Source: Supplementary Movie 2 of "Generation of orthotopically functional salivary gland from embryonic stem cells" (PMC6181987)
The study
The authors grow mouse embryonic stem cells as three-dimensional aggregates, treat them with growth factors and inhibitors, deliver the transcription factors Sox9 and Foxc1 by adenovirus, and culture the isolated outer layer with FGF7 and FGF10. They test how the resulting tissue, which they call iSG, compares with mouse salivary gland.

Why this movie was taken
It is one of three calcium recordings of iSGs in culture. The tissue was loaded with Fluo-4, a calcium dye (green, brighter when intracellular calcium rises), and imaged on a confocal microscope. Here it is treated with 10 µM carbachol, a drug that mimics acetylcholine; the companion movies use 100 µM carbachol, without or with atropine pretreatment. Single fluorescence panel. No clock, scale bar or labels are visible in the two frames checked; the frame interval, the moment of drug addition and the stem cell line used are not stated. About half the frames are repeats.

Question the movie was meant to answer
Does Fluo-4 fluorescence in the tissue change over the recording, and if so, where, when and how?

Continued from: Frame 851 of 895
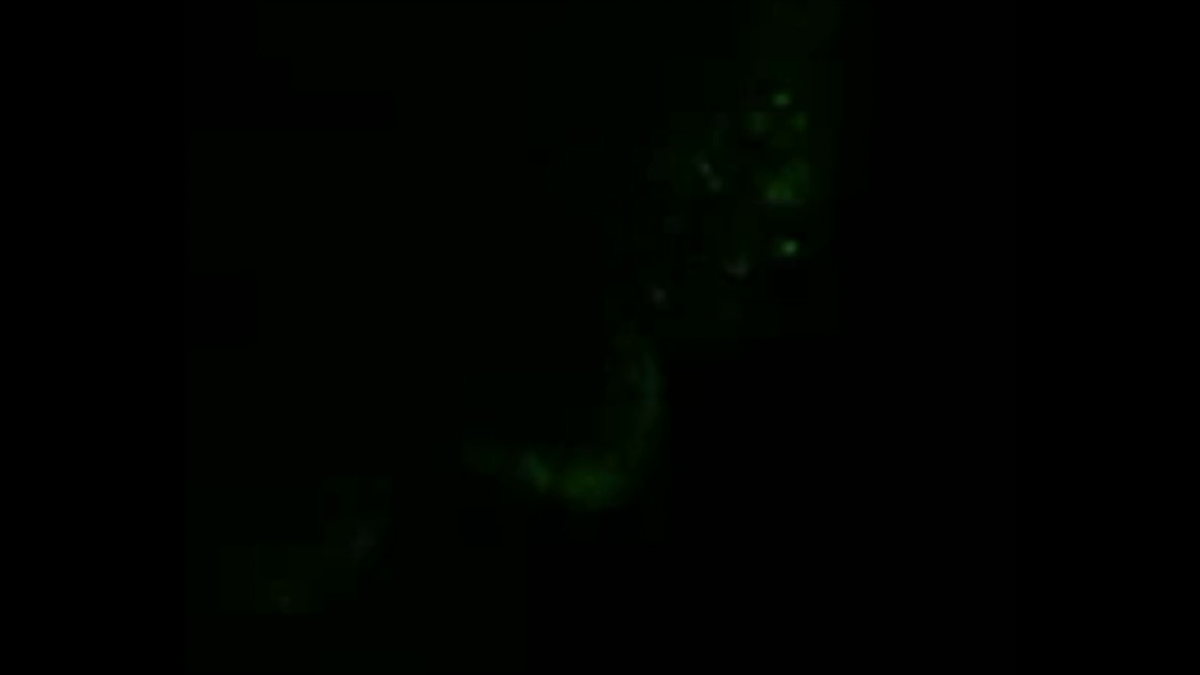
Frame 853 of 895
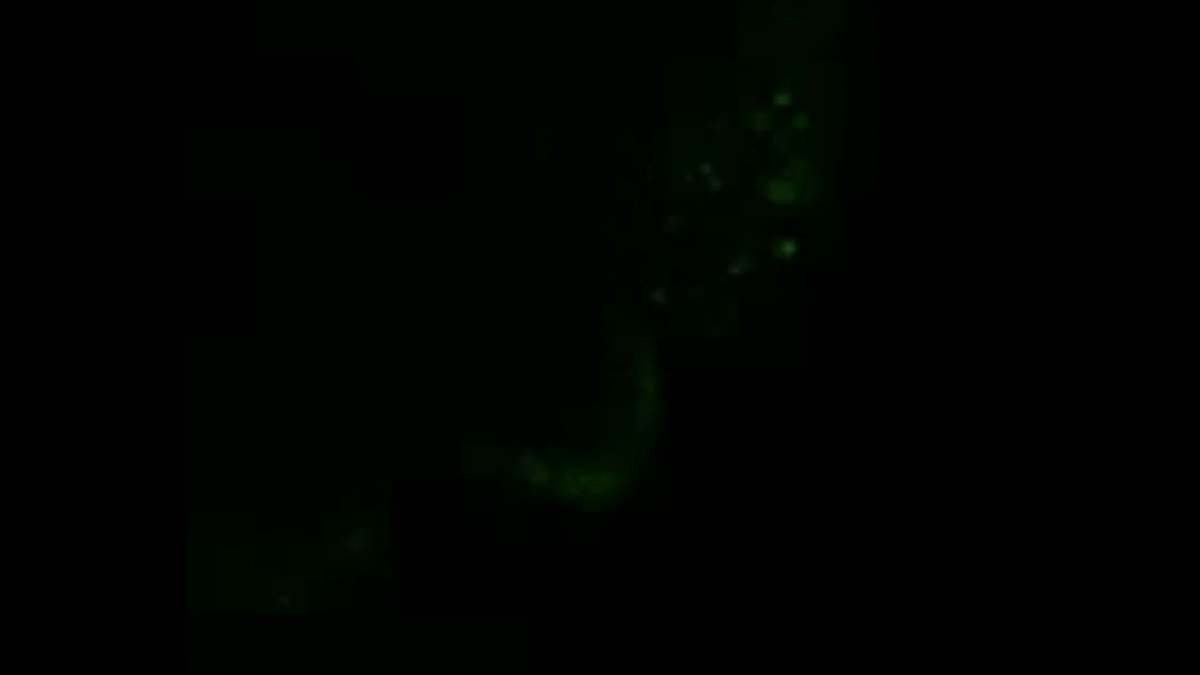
The tissue's calcium did not visibly change over these two frames. The compact bright cell, the uppermost cell, the lower part of the margin and the band's bend all keep the level they had, which in the bend and margin is close to that before the response, and no cell is recruited or fires. So short an interval tests nothing further about calcium entry or removal.

In a single step, the marginal cells and band lose fine texture, while a faint patch between the inner pair and the band, a tiny spot beside that pair and the diffuse tissue on the band's far side become slightly clearer. Opposite small changes arriving at once in separate regions fit compression redrawing the image better than simultaneous release in some cells and clearance in others.

The lower cell's crescent becomes a slanted streak in the same step, so the shape described at frame 851 should not be read as its true outline, and its calcium remains unresolved.

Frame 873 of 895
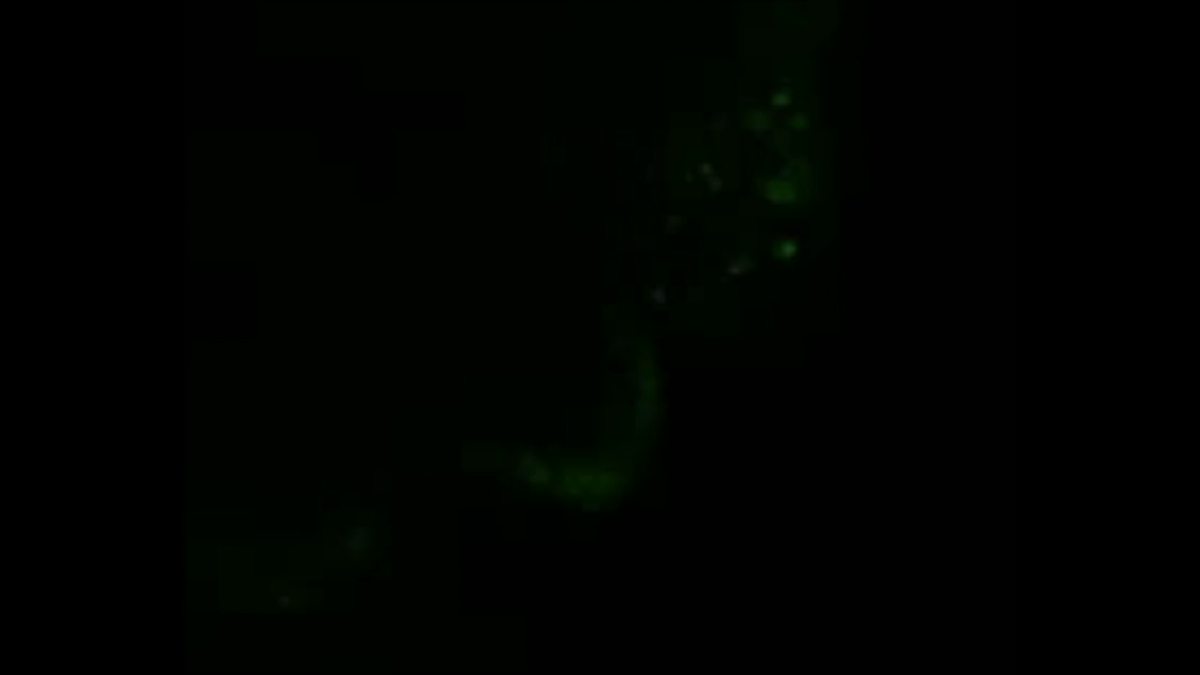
The tissue's calcium did not visibly change over this interval. No cell is recruited or fires again, and the cell inside the upper margin that had spiked repeatedly stays silent. So close to the end of the recording, Fluo-4 in the band's bend and in the cluster as a whole is within about a tenth of its level before the response. The calcium rise was therefore a transient that most cells cleared, rather than a response held for as long as the tissue was watched. The movie does not show whether carbachol was still present; if it was, desensitisation or reduced entry must have ended the signal. The compact and uppermost cells remain bright, but they had brightened slowly before the response, so dye load, focus or poor health could account for that.

The outer margin's diffuse upper part looks marginally fainter and more uneven, but the difference is close to flicker. The lower cell keeps its slanted streak at steady brightness, so it gives no sign of a new calcium rise or fall.

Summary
The tissue is an epithelium grown from stem cells and tested for a muscarinic secretory response. In native salivary acinar cells, carbachol activates Gq-coupled receptors, IP3 releases stored calcium, and store-operated entry sustains the rise, which opens the channels that drive fluid secretion (PMC12939591). Fluo-4 reports only the calcium step.

Cells stayed near rest until about frame 250, apart from compact cells that brightened slowly. Calcium then rose in order: the cluster's outer margin from about frame 253, its inner cells and compact cell by 261-279, the band's upper limb from about 271, its bend from about 277, and the tissue on the band's far side from about 301. The signal peaked at about frames 300-340, some 40-90% above rest depending on the region, and then fell. By about frame 500-535 the margin and upper limb were back at their starting level and the band had lost about four fifths of its gain. One cell or small group inside the upper margin fired four separate spikes, at frames 363, 401, 437 and 489, before going quiet. The loss of detail at frame 805 was compression.

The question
Yes. Fluo-4 fluorescence changes: a single rise and fall in most of the tissue, starting at frames 253-301 according to place, peaking at about 300-340 and mostly gone by about 535, with repeated spikes in one cell on the way down. Frames 119 and 229 give the baseline, 269-307 the rise, 361-535 the fall. A small residue late on cannot be told from slow drift, and frame 1 and the frames after 805 are weakened by compression.

The companions support a muscarinic cause. Tissue given 100 µM carbachol begins to rise at nearly the same frame, but faster and higher, about 2.5-fold against about 1.5-fold here in the brightest tissue. Atropine-treated tissue shows no rise and only fades slowly. These are single recordings of different tissues, and addition time and frame interval are unstated. Secretion and cell type are not tested.

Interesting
The response took about 45 frames to recruit the tissue, from the cluster's margin to the far side, against about 20 in the 100 µM recording. Slow drug arrival, or longer and more variable delays at a low dose, could explain this; a signal passed between cells is possible, but no front was seen. I am fairly sure of the order, not the cause. A tracer dye with the drug, and gap-junction block, would separate these.

One cell oscillated while its neighbours showed a single transient. Its spikes shrank, and the last came after a longer gap, as weakening IP3 drive or poor store refilling would give. Isolated acinar cells oscillate at low agonist (PMC8352588), and so does a salivary duct line (PMC5310762). I am confident of the spikes, not of the cell type. Staining the same cell for acinar and duct markers, and removing external calcium, would test it.

The signal fell back although no drug removal is described. Desensitisation, store depletion or weak calcium entry are likely; washout cannot be excluded. Compact cells stayed bright, but had brightened before the response. A second carbachol dose, Orai block and a ratiometric dye would separate these.

The cluster deformed slowly, and this began before the main rise. Settling of loosely held cells is likeliest; contraction or lumen swelling is speculative. Volumes with a membrane label, with vehicle or carbachol, would test it.

